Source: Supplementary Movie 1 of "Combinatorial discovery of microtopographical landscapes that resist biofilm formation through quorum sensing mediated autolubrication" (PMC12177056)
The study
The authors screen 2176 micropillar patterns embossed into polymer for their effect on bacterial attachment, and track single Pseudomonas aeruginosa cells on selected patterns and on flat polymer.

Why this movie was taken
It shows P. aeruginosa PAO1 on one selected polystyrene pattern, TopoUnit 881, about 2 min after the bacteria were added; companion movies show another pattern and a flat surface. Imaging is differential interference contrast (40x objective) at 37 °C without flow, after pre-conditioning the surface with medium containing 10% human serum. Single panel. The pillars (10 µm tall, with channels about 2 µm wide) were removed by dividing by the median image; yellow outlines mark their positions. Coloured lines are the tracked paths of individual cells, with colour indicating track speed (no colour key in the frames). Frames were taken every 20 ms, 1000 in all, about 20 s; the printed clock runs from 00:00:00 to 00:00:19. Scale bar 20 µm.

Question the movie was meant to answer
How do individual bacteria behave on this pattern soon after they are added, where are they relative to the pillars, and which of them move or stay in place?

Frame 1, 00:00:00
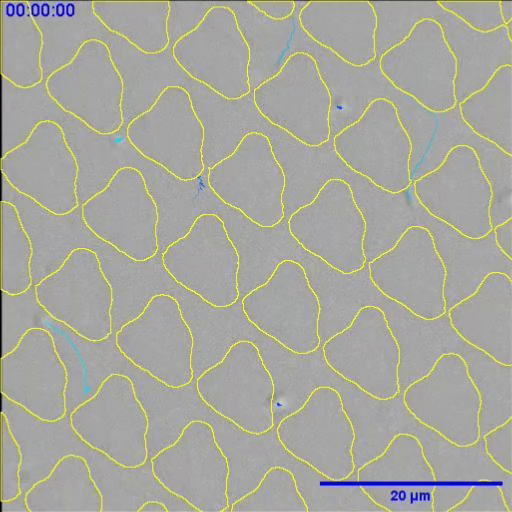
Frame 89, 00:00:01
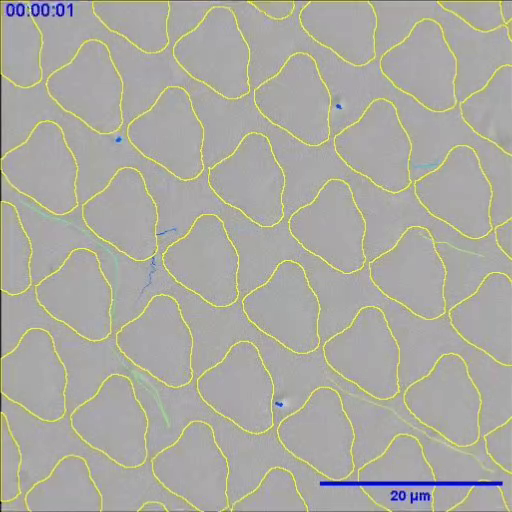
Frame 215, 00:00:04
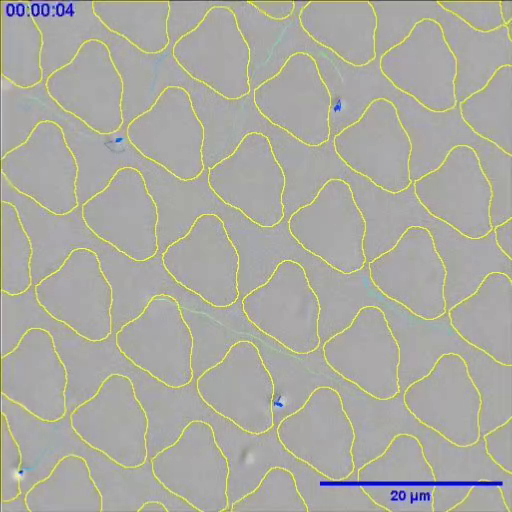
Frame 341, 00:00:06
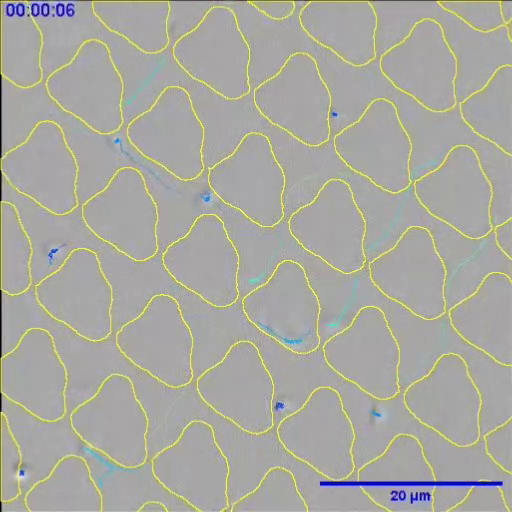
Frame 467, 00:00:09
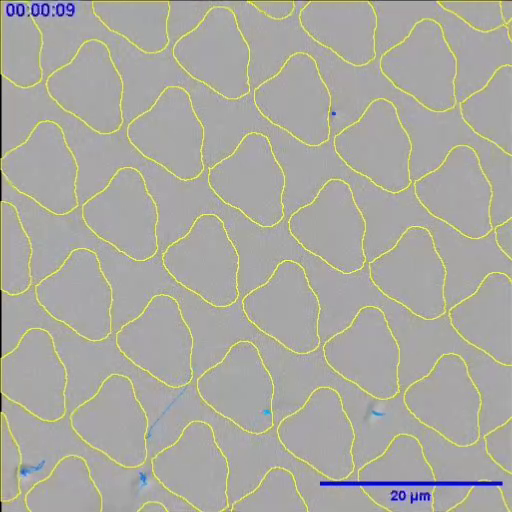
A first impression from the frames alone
Holding cells sit at the same one or two positions of the repeating pillar unit, mostly on the same side of each pillar. Frames: most long holds fall on two equivalent sites. One is the right flank: the upper and lower beside-pillar residents at the start, the lower-left resident, the lower wall cell from about 12 s, and the left-hand pillar cell from about 17 s. The other is the lower-right corner facing a junction: the upper-left corner resident, the left-gap cell from 11 s, the upper-pillar-tip cell at 17-18 s, and a briefer hold near the lower edge at about 9 s. Left flanks hold few cells for long; exceptions are an upper-left wanderer and an upper-right-flank resident. Inference: the asymmetric outline may have a capture side, set by wall curvature, a sheltered corner or uneven serum coating. That would be more specific than 'cells stop near walls'. The directional contrast of DIC, or outlines shifted from the true walls, could produce the same bias.

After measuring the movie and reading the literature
Bacteria pause beside narrow necks between pillars
In one 20-second movie of this pillar pattern, 7 of 12 bacteria that stayed put sat close to the narrow gap between neighbouring pillars, but an apparent preference for the right side of each pillar depends on image alignment and is not clear in later pictures.

The decisive test, imaging the pattern after rotation or in more raw fields, cannot be run here, so whether pillars have a capture side stays open. What can be asked is whether cells that stay put share a position within the repeating unit.

I fitted the pillar lattice and folded positions into one unit cell. Twelve hand-selected holds lasted at least about 2.5 s. Five of twelve, on five different pillars, fall within 1.3 um of one right-flank point; three of twelve fall at the lower-right corner; four are elsewhere. Clustering exceeds random placement in the channels (p=0.008), near walls (p=0.007) and on swimming paths (p=0.03), uncorrected. The reader's pattern is there, but rests on a dozen cells in one field.

Both favoured sites lie on either side of the same narrow neck, 1.1 um wide in the outlines, between neighbours in a row. Seven of twelve holds lie within 3 um of a neck, against 25-29% expected. A simple reading is that cells stop at a constriction between two pillars. The cut-off was chosen after looking, and the cause was not tested.

The right-left contrast is weaker. Swimming tracks fit the channels best when moved 0.44 um right, suggesting misplaced outlines; this lowers right-wall holds from eight to seven of twelve, and one more pixel gives six. The DIC evidence points the other way: in eight of nine held cells the centre of the image dipole lies left of the track mark, so the net correction is unresolved.

Fig. S7b gives later stills of this pattern. Digitised by eye, stationary tracks at 2 h and 4 h mostly avoid the wall along the through channel (10 of 55 and 6 of 69). As drawn, they also favour the right wall over the facing one (30 v 15; 45 v 18); after the same shift the two are nearly even (17 v 23; 31 v 28). Necks are not favoured then (25% and 26%, equal to area), which counts against the neck reading unless pockets fill with time. The other movies cannot test it: a different pattern, with one long hold also at a lower-right pillar edge, and a flat surface.

The paper already states that cells become trapped in crevices between pillars and plots these stationary tracks. In what I read, it does not fold positions or name a side; Figs. S7c, S1c and S2a were not opened. Position-specific attachment on curved pillars is known under flow (PMC7275075). Overall: holding in crevices is real and reported; a preferred spot near necks is suggestive in 12 cells; one-sidedness is unproven.

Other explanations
1. Outline misregistration. For: fast tracks fit the channels best when moved 4 px right, and one right-flank hold plots inside its outline. Against: it only lowers right-wall holds from 8 to 7 or 6 of 12, and a uniform shift cannot create clustering across pillars. About 50% likely to account for much of the right-left contrast. 2. DIC shear. For: all 9 held cells measured are dipoles with the bright side to the right. Against: in 8 of 9 the dipole midpoint lies LEFT of the track mark (up to 4.8 px), so correcting to it would move cells left, the opposite way from rival 1; the bias could then increase. Net effect unresolved. 3. Chance with 12 hand-picked holds and post-hoc sites: p 0.007-0.035 uncorrected; about 30%. 4. One-sided capture by wall shape: for, 5 of 12 tight at one right-flank point on five pillars, and uncorrected right v upper-left at 2 h and 4 h of 30 v 15 and 45 v 18; against, 17 v 23 and 31 v 28 after a 4 px shift, though that shift was measured in the 2 min movie, not in those stills. About 10%. 5. Uneven serum: ToF-SIMS found no protein-content difference between features, but flanks are not resolved; under 5%. 6. Residual flow or tilt: untested; under 5%.

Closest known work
PMC12177056 (opened, source) is nearest: crevice trapping on pattern 881, with stationary tracks plotted; left as new is only a position within the unit cell, from 12 holds. PMC7275075 (opened): P. aeruginosa and E. coli attach at particular positions on pillars and corrugated walls, driven by flow shear; this movie has no flow. PMC12423643 (opened): surface dwell times and the background of rectification by asymmetric objects; no pillars studied. PMC6547659 and PMC4876399 (abstracts only): residence time of bacteria in microstructures; sperm in corners.

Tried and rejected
First blob detector gave about 82 detections per frame, mostly outline compression noise; a normalised one fragmented some holds, so track-mark persistence was used, which also picks up fading or crossing swim tracks and needed hand selection. Neck preference at 2 h and 4 h: absent. An earlier statement that the DIC dipole supports a rightward correction is withdrawn: the midpoints lie left of the marks in 8 of 9 cells. One run failed on a syntax error. The 2 h and 4 h marks were digitised by eye, not blind (error about 0.4 um), and are not independent cell counts.

